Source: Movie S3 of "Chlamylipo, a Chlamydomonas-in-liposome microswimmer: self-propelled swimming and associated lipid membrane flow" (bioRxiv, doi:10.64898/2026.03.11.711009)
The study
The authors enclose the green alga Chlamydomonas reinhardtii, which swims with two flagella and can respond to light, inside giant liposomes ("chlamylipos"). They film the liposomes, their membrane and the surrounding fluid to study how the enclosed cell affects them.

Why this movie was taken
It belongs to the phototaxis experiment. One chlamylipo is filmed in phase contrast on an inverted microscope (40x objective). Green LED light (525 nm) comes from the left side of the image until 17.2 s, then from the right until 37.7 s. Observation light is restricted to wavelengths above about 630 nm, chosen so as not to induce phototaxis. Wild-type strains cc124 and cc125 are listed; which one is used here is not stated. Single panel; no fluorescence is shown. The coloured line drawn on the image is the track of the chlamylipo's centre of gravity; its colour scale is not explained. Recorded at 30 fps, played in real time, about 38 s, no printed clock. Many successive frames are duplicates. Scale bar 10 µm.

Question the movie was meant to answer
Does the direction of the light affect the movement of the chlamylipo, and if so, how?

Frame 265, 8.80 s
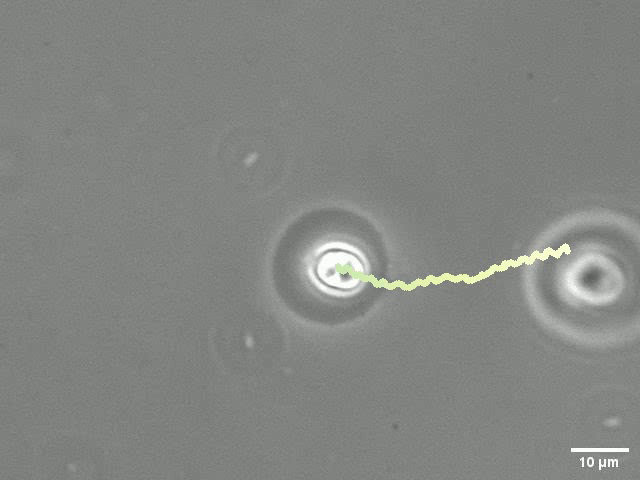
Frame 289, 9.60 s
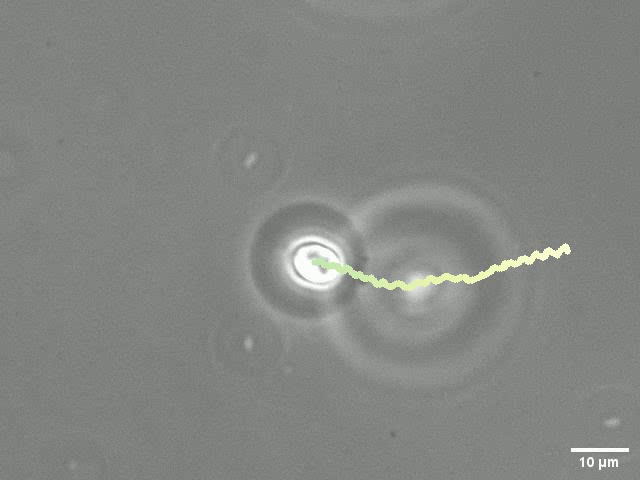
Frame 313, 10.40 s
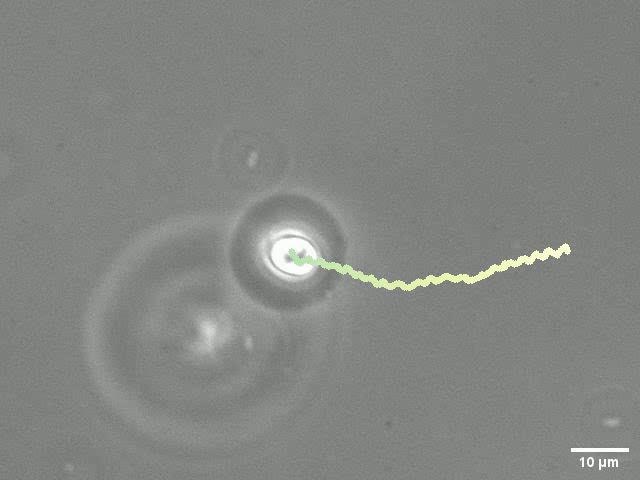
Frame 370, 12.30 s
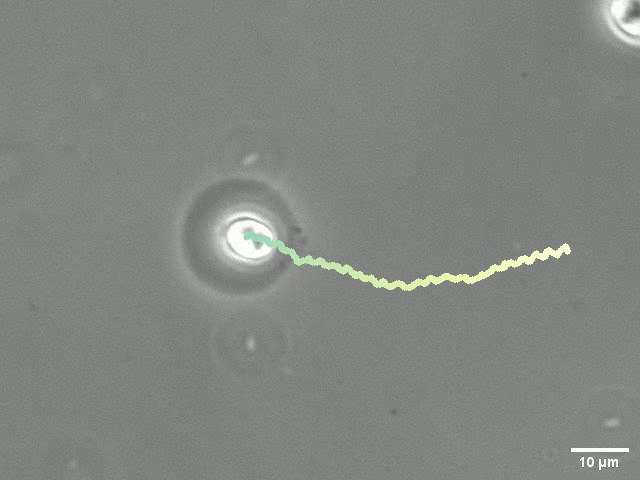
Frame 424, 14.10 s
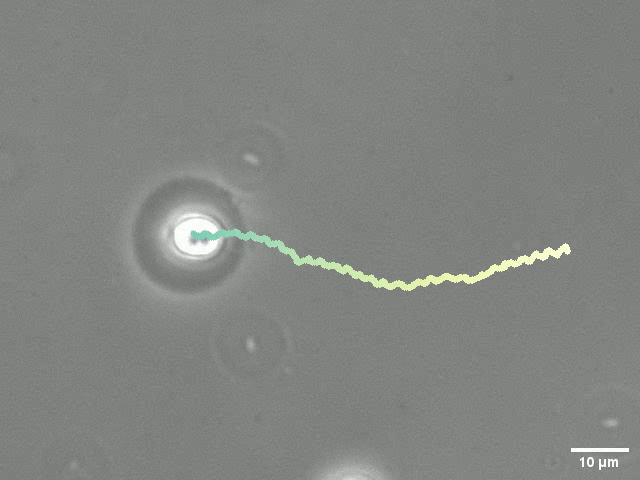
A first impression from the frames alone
Dark specks may be held in a wake that travels with the vesicle, not stuck to the membrane. Frames: specks appear almost only around the trailing half, on the right during the leftward leg and on the left during the return. Some sit 1-2 µm outside the rim (about 31.2-33.0 s) yet keep the vesicle's pace of about 5 µm/s, while other free specks only jitter. They slide past the rear pole, then fade. Established: idealised puller swimmers (squirmer models) can have a closed recirculating region behind the body, and such a region can carry particles without attachment. Inference: the chlamylipo may act as a slow puller with a trapped wake. That would explain rear-only gathering, an equal speed without contact, sliding, and the shift to the new rear after the U-turn. Membrane buds, tethers or lipid flow remain alternatives, and the specks are too few to map a flow.

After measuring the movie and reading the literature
Specks trailing the vesicle are probably attached clumps
Dark specks really do ride at the back of one alga-driven vesicle whichever way it swims, but they look more like clumps stuck to its membrane than particles caught in a pocket of fluid, although attachment could not be tested directly in this movie.

Two tests that would decide this cannot be run on Movie S3: it has no lipid label and no tracer beads. What follows rests on S3 itself plus one vesicle each in S13 and S11.

The specks are real. In coordinates moving with the vesicle, strong dark spots crowd the trailing side and are scarce at the front on both legs; the bias weakens during the turn. The drawn track spoils the bin right behind the vesicle, but the bias remains at 30-60 degrees and in S4, the same vesicle without a track: 140 frames pooled over at least 6 leg segments, the first of which may be the same footage. Specks are there from frame 1.

Most sharp specks lie on the rim. Four cases lie beyond it, and one of these, at 8.1-8.5 s, looks joined to the rim by a stalk. A blurred clump holds a gap of 3.5-4.4 µm from 28.8 to 32.2 s, after the gap had grown from 2.4 µm.

Against a trapped wake: in S13 the trailing clump is bright with labelled lipid, touches the rim and stays on the trailing half for 2 s; a second one appears later, and Figures S3 and S4 show such a clump without remark. In S11, 1 of 29 bead tracks within 95 px behind the vesicle keeps pace, while 3 of 4 beads just ahead do.

Against my reading: beads beside the vesicle and next to its edge move at a median 0.91 of its speed (2 of 4 at 0.9 or more), so free particles close to the membrane can keep up; only 4 rear tracks lie that close. The S3 clump lagged slightly. In S13 one bright spot rides at the front.

It is inference that a closed incompressible membrane cannot sustain the steady axial slip of the textbook puller wake, and that close behind a no-slip body fluid lags little, so near-equal speed is no sign of trapping.

I judge attached clumps most likely (about 70%), unattached dragging next (15%), a closed wake unlikely (8%). Both attachment and lipid flow were alternatives the first reader named. Why clumps sit at the rear is untested: in the one U-turn measured, the vesicle slowed to 1.8 µm/s and specks followed the rear, as they would if vesicle and clumps turn as one body, or if flow re-sorts them. Crossing of the rear is mostly clockwise (14 of 21 and 6 of 7 tracks), but no roll rate is claimed.

The preprint text does not discuss the specks, and passages from the journal version, the nearest paper opened, add nothing. Labelled lipid and beads together, in a turning vesicle, would settle it.

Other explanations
1. Closed recirculating wake of a puller (first reader), about 8%. For: rear-only, nearly equal speed, four off-rim cases in S3. Against: only 1 of 29 rear beads keeps pace in S11; lipid-positive clumps at the rear in S13. Inference from theory: the textbook wake needs steady axial surface slip, which a closed incompressible membrane cannot sustain when averaged round the axis. A thin trapped layer inside about 60 px is not excluded (4 beads).
2. Ordinary no-slip dragging close behind the body without trapping or attachment, about 15%. For: nearly equal speed within 1-2 µm over half a second needs no closed wake (inference); side beads next to the edge keep pace. Against: a clump held at 3.5-4.4 µm for over 3 s and the stalk.
3. Buds or tubes of the vesicle's own membrane versus adhered foreign lipid: not separable; both are counted as attached.
4. Overlay, focus or detection artefact, under 5%. The bias holds in S4, which has no drawn track: rim hit rate leftward 0.26, 0.22, 0.11, 0.04, 0.02, 0.03; rightward 0.24, 0.14, 0.07, 0.03, 0.01, 0.01.

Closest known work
Nearest paper opened: PMC13333194, the journal version of this study, by keyword passages only. Same system; the returned passages do not mention debris, a wake, tethers, pullers or rear clumps. What is left as new is only the unremarked rear position of the specks and clumps.
Abstracts seen in search, not opened: PMC4992151, bare Chlamydomonas entrains microparticles; no vesicle. PMC9407364, membrane tubes holding bacteria propel a vesicle; not passive clumps. PMC12931262, internally driven vesicle with local membrane slip; no attached rear material. With few searches and no opened comparison paper, priority is not established.

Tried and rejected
Simple blob linking gave 203 tracks dominated by rim texture, not used. Autocorrelation peaks at 2.9-3.5 s are weak (0.17-0.32) and absent in several sectors; they also do not fit a simple roll at 20-36 deg/s, which would take 10-18 s. My earlier claim of a slow roll with about six cell turns per roll is withdrawn. A first S11 map had too few tracks and was redone with a lower threshold. S4 tracking failed when the vesicle left the frame; only well-fitted frames were counted.

